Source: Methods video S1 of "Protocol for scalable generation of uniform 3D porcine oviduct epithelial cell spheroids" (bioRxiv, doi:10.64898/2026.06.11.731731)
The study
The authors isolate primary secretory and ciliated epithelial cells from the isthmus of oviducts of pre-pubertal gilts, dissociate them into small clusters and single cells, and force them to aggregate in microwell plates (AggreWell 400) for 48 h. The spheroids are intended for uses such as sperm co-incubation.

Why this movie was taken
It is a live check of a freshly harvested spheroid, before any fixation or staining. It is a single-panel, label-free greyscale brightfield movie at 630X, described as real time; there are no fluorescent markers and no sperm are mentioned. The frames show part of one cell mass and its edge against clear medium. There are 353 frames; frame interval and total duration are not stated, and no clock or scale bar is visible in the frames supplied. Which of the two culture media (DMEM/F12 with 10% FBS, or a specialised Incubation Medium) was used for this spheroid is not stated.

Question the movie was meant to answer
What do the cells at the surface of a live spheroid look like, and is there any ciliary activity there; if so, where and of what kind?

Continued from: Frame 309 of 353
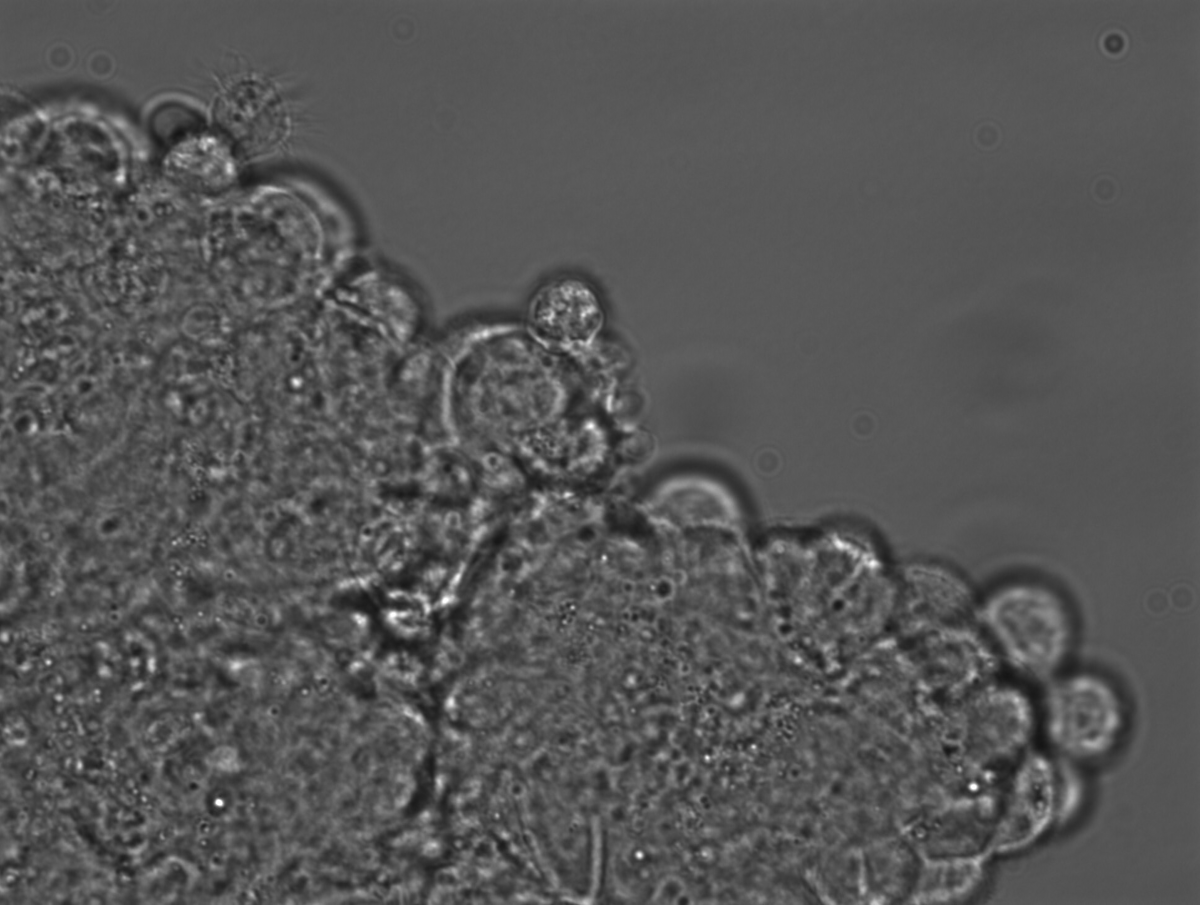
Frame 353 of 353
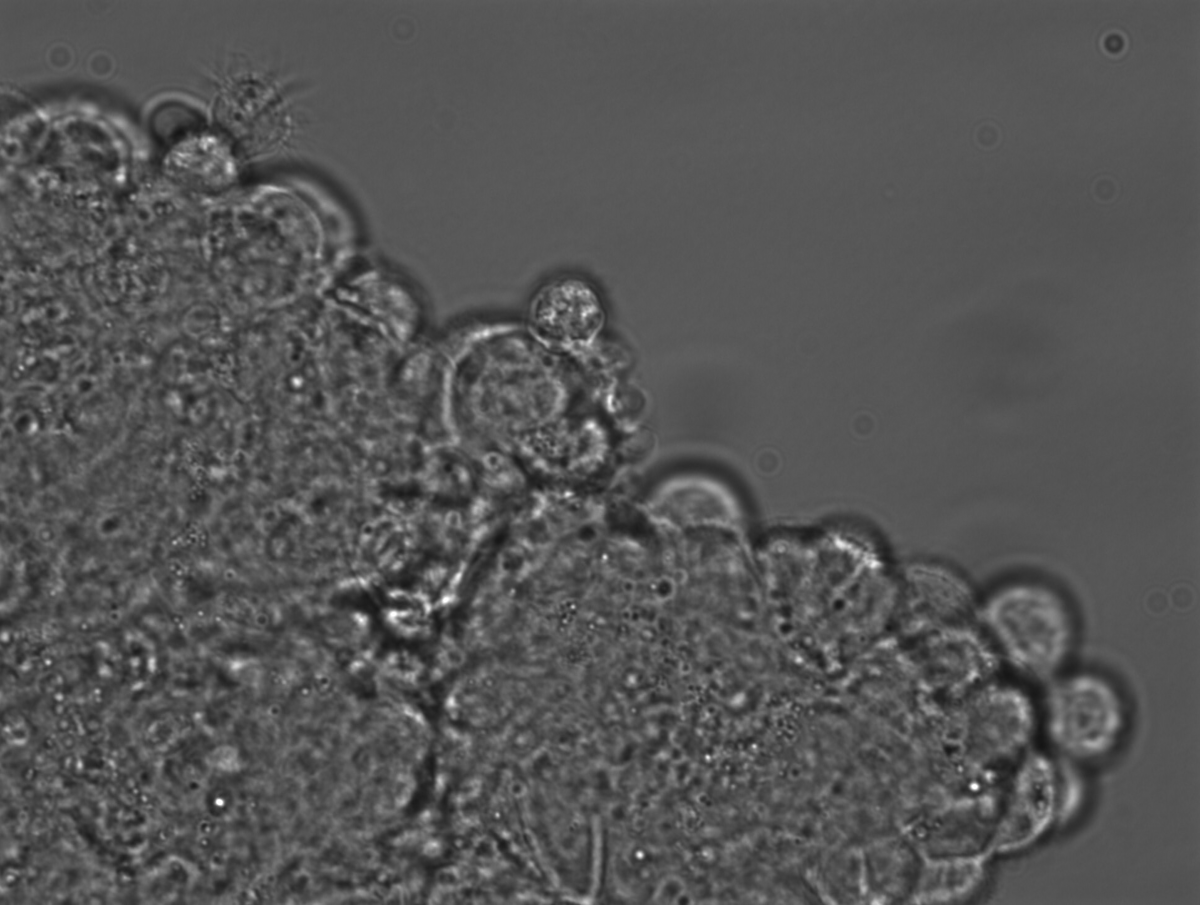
The cilia are still beating when the movie ends. The groove beside the serrated cell, the dome base and the serrated border slow slightly to about 2.9 frames per cycle, with the shoulder close at about 3.0. The groove's neighbouring points keep the same order of peaks. The upper-lobe cell's hairs still take new angles from frame to frame, with no shared rhythm and no lasting change in the body's sharpness.

At the cleft mouth, the large cell now carries two rounded bodies on its free margin: the older, displaced bleb and the newer one above it. Brightness beside the newer one still jumps as if it is being rocked, but its outline stays. Slow blebbing or vesicle formation and fast mechanical jostling therefore seem to happen together here.

The far domes stay still and cell contacts hold. Overall, the movie supports active ciliary beating in several patches, strongest along the lower lobe's margin and plainest as hairs on the upper-lobe cell, among surface that shows none. Order is seen within a patch, but no wave runs across the spheroid. The unstated frame interval leaves the true rate unknown, and about three samples per cycle leave the stroke direction ambiguous.

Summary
In the oviduct, secretory cells condition the fluid, and multiciliated cells move it with dynein-driven cilia. After dissociation, these cells must re-adhere and repolarise for cilia to face the medium. Here they form a cohesive mass of two lobes separated by a cleft, with domed and loosely held round cells at the margin. This architecture holds from frame 1 to frame 353, apart from a very slight drift.

Cilia beat throughout. The strongest rhythm is on the lower lobe's margin, in the groove between the serrated cell and the adjacent dome and at that dome's base. Both cycle together, every 3.2 frames at the start, 2.7 around frames 177–221 and 2.9 at the end. The flat shoulder beside them keeps its own rate, 2.4–3.0 frames. The serrated border flickers in place, and the upper-lobe cell's hairs change angle on nearly every frame without a shared rhythm.

Two slower events accompany this. Strands in the cleft relax one way and settle by about frame 45. At the cleft mouth, the large cell's bleb is displaced and reshaped (about frames 89–200), and a second rounded body appears above it, first outlined around frames 190–221 and persistent from about frame 250.

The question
Largely answered. The surface is uneven: smooth domes, loosely attached spherical cells, a serrated border and one cell with radiating hairs, rather than a flat epithelium. Ciliary beating is present but patchy: a regular beat on the lower lobe's margin, and asynchronous sweeping on the upper-lobe cell. The far domes show no beating in this focal plane. In bovine isthmic spheroids, about a quarter of cells are ciliated (PMC10293210), so patchiness is expected. Points within the groove peak in sequence over about a third of a cell's width, but no wave crosses the spheroid. The frame interval is not stated, so the rate cannot be given in hertz; about three samples per cycle also leave direction, and possibly the true rate, ambiguous. The cleft-mouth switching is too slow and irregular to be a beat. A speck in the medium wanders about one small cell's width between frames 101 and 251, away from the surface, which does not show cilia-driven flow.

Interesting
1. The groove and dome base share one drifting rate, while the nearby shoulder often differs (3.0 versus 2.4 frames around frames 89–133) and approaches it later. Each tuft may have its own pace, with weak coupling through the fluid. Confidence is high in separate rhythms early, low in coupling. High-speed imaging, with the medium's viscosity raised, would test this.

2. The second rounded body at the cleft mouth is a one-way change. It may be a bleb, a secreted vesicle or a body rolling into focus. Confidence is high that it appears and persists, low about its nature. Longer imaging with a membrane dye, annexin V and a viability dye would separate secretion, blebbing and death.

3. The upper-lobe cell's hairs project around most of its visible outline. The cell may have rounded up and lost a confined apical domain, or its apical face may simply point toward us. Confidence is high in motile cilia, low in lost polarity. Acetylated tubulin, F-actin and ZO-1 staining with a focal stack would test this.

